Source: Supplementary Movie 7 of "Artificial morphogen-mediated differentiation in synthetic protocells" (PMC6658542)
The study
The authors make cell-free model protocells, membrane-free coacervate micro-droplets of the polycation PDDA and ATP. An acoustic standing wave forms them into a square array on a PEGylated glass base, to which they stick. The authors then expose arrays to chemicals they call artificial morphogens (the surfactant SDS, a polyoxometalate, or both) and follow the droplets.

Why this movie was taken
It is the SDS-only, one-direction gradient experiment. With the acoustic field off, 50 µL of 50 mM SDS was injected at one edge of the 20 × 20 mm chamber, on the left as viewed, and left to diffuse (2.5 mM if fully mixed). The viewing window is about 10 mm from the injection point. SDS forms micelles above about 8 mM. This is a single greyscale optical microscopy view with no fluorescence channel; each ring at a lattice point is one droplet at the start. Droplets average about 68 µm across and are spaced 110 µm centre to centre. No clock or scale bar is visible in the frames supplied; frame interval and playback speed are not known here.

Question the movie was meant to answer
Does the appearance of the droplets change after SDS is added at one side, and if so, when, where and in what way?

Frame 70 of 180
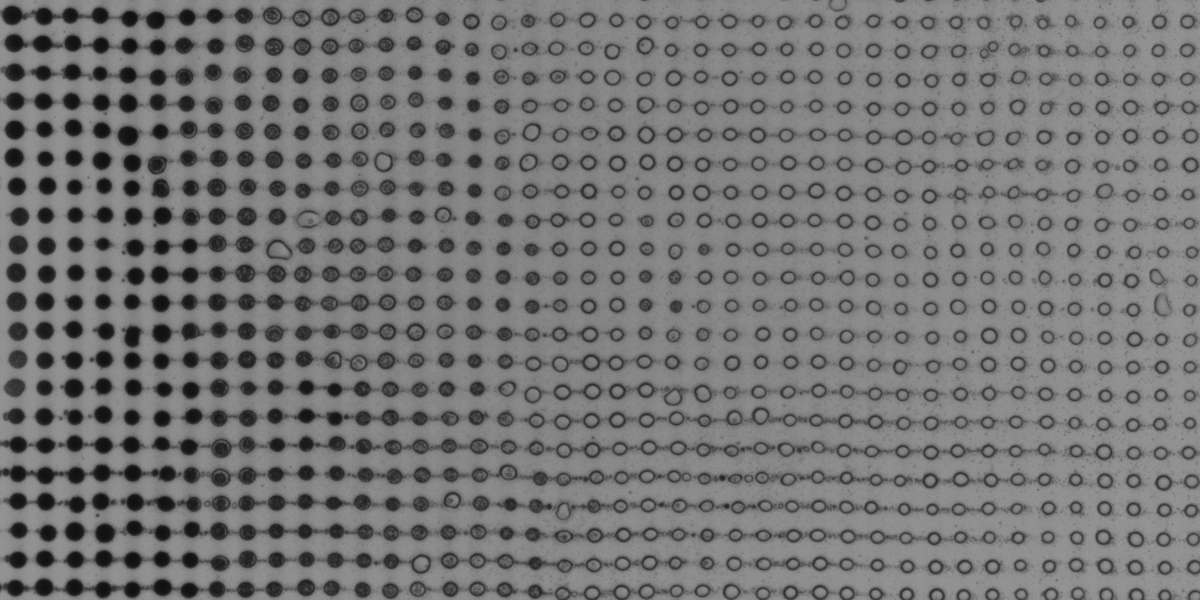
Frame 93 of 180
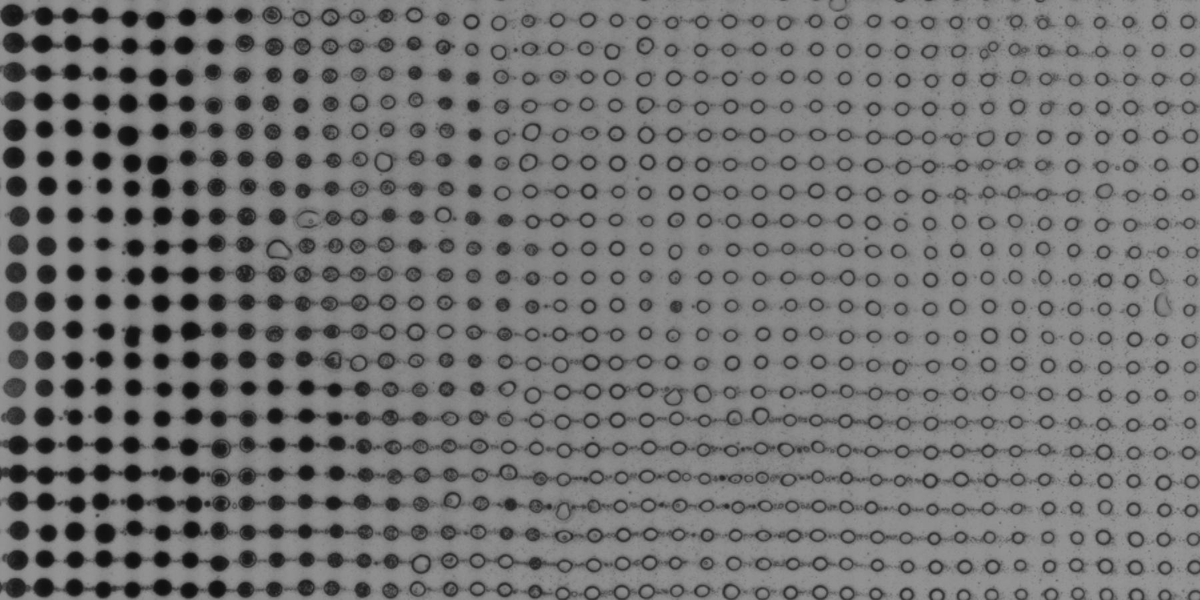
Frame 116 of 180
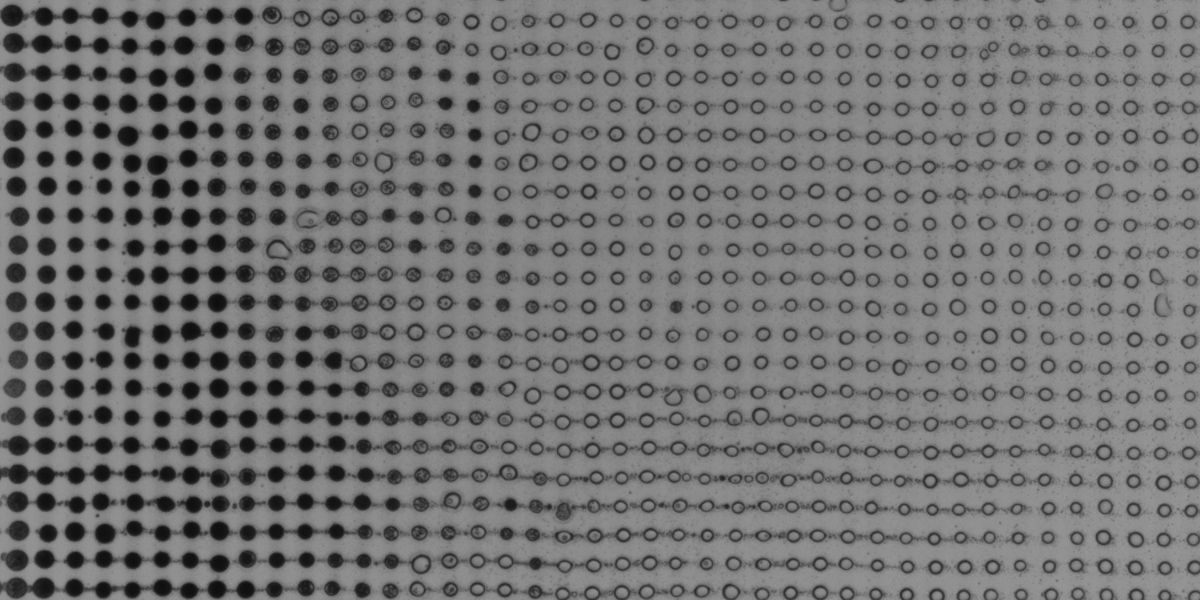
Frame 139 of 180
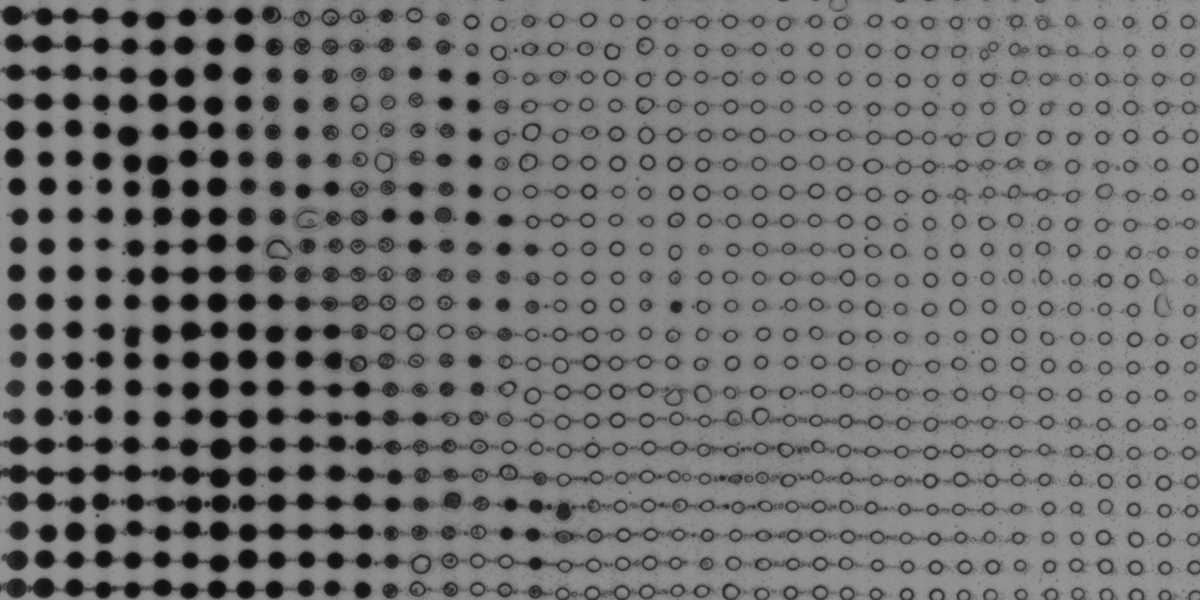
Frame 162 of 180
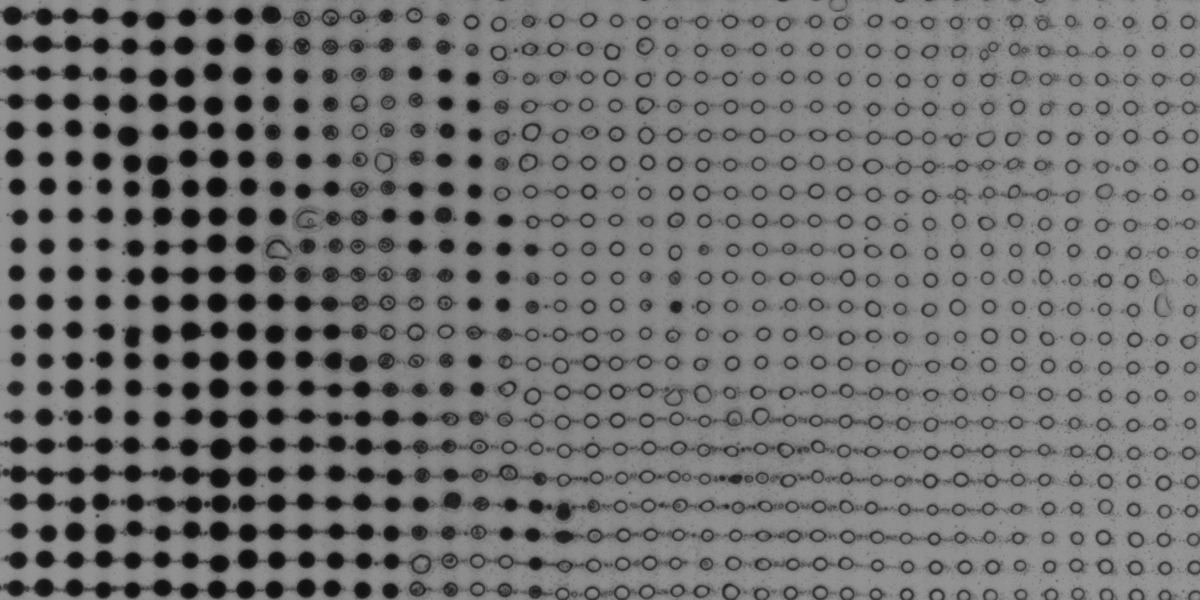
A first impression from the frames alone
Swelling and paling followed by compaction and re-darkening. Middle-row droplets widen from about 53 µm to about 80 µm, become pale and grainy, then contract to about 60 µm and darken. The paling starts in the middle rows, which also received SDS first. Polyelectrolyte-surfactant complexes can loosen with excess surfactant, so temporary over-charging followed by SDS loss is possible. Osmotic inflation and deflation of a vesicle is an alternative. Whether the compacted body has the same composition as before swelling is unknown.

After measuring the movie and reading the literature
Surfactant-treated droplets swell, pale, then shrink back
In the row of artificial cells nearest a detergent source, all 19 droplets that had already turned dark widened by a quarter to a third and became paler for some minutes, then shrank and darkened again almost to where they started.

Three things cannot be settled from this movie: SDS level, droplet height and composition. One test of mine also failed, as told below.

Near the source, droplets darken as SDS arrives. Several minutes after injection reaches the window, the nearest ones change again. All 19 droplets of the first column widen by 24-35%, all 19 pale, and 16 of 19 finish within 5% of their earlier diameter; the rest end 5-10% smaller. At 5 s per frame, middle rows go from about 60 to 77 and back to 57 µm. In the second column 19 of 19 swell, less strongly, but only 6 pale clearly. In the next two columns 4 of 38 rise by more than 6% and none pale. Edges stay sharp and drift is under a pixel, so this is not focus.

Droplets that darkened first swell first and most, which ties the event to the SDS front. I first thought that late starters also finish early, as a shared rise and fall of SDS predicts. Measured at half height, that reverses: start and end rise together over all 38 (rho 0.71). In the upper and middle rows, however, the start follows arrival (0.83) while the end does not (0.12). A common ending is plausible there, and a delayed response of each droplet remains possible.

Optical density times area stays near its starting value in the column median (0.96-1.17), but single droplets range from 0.69 to 1.34. Dilution fits; strict conservation is not shown. Flattening on glass would look alike, and a shell inflated by osmosis would too.

The paper does not report it. Fig 2f-i and Supp Fig 18b count three classes and no sizes; Fig 2d is a 30 min image that begins, by landmark matching, at the fourth movie column. Its fluorescence shows columns 4-6 already nearly free of labelled ATP, without this swelling, so ATP loss alone seems insufficient. Against my reading, the authors' simulation has the gradient still rising at 10 min, and 20 mM SDS for 30 min gives dark bodies.

None of five other movies repeats the conditions. Reversible, charge-driven inflation is known for silk coacervates. What remains new is a near-reversible swelling within SDS/PDDA bodies after their transformation, counted in two columns of one experiment. Labelled-PDDA confocal stacks during an SDS step up and down at fixed osmolarity would decide the cause.

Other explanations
1) Osmotic inflation and deflation of a closed vesicle (about 20%). For: the paper's confocal shows a polymer shell around water; the flat grey profile at peak in the palest droplet (67-70 out to about 0.8 radius) suits a shell or disc better than a solid ball. Against: needs a transient osmolyte difference confined to two columns. Untested.
2) Flattening on glass, then recoil (about 15%). It would give width, paling and constant projected density. The authors invoke 'transient interfacial dewetting' for enlarged droplets at low SDS (Supp Fig 17b). Against: the two clearly irregular droplets keep and regain their outline (correlation 0.85-0.93); the other six of eight are too round for the test (-0.16 to 0.65). No side view.
3) Delayed response timed from each droplet's own exposure (about 12%). For: half-height start and end correlate overall (rho 0.71). Against: in upper and middle rows the end is unrelated to arrival (rho 0.12).
4) Loss and regain of scattering material (about 6%). The palest droplets lose up to 31% of integrated density under one stray-light assumption; end/start is 0.84-1.00 in column 1, so a small permanent loss is possible.
5) Defocus, illumination, drift (about 2%). Against: sharp edges, flat neighbours, sub-pixel drift.

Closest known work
Nearest opened: PMC9306657 (passages read): alginate/silk coacervate droplets reversibly inflate into vesicles when charge balance is shifted. Same: reversible charge-linked inflation of a coacervate body. Different: silk, pH-controlled, droplet-to-vesicle change. Left as new: swelling and near-complete recovery within SDS/PDDA bodies that are already transformed.
PMC6658542 (source, opened): same movie; not reported.
PMC9910039 (Account, passages): osmotic swelling during POM vesicle formation and SDS vesicles; no reversible SDS swelling in passages seen.
PMC7558656 (review of polyelectrolyte gels with amphiphiles; abstract and one reference-list passage): volume transitions; cites redissolution of complexes in excess surfactant, a paper I did not read.
PMC6941959, PMC12462236: abstract openings only.

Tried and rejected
'Late starters finish early': withdrawn. It appeared with a fixed 6% threshold (rho -0.89, n=10; -0.40, n=28; -0.09 in middle rows, n=18; -0.04 pooled) but reverses with half-height times (+0.72, +0.29, +0.38, +0.71); small bumps cross a fixed cut-off late and leave it early.
'Integrated density is constant': narrowed from medians of nine middle-row droplets to the spread in all 19.
Grain texture stretching with the droplet: same-droplet correlation about 0.9 versus 0.18 between droplets, but unscaled matching is nearly as good (0.67 versus 0.73) and the background has a fixed pattern (0.9); not used.
Outline memory: usable for 2 of 8 droplets only.
Movie 5 as a constant-SDS control: too short a tail after darkening.

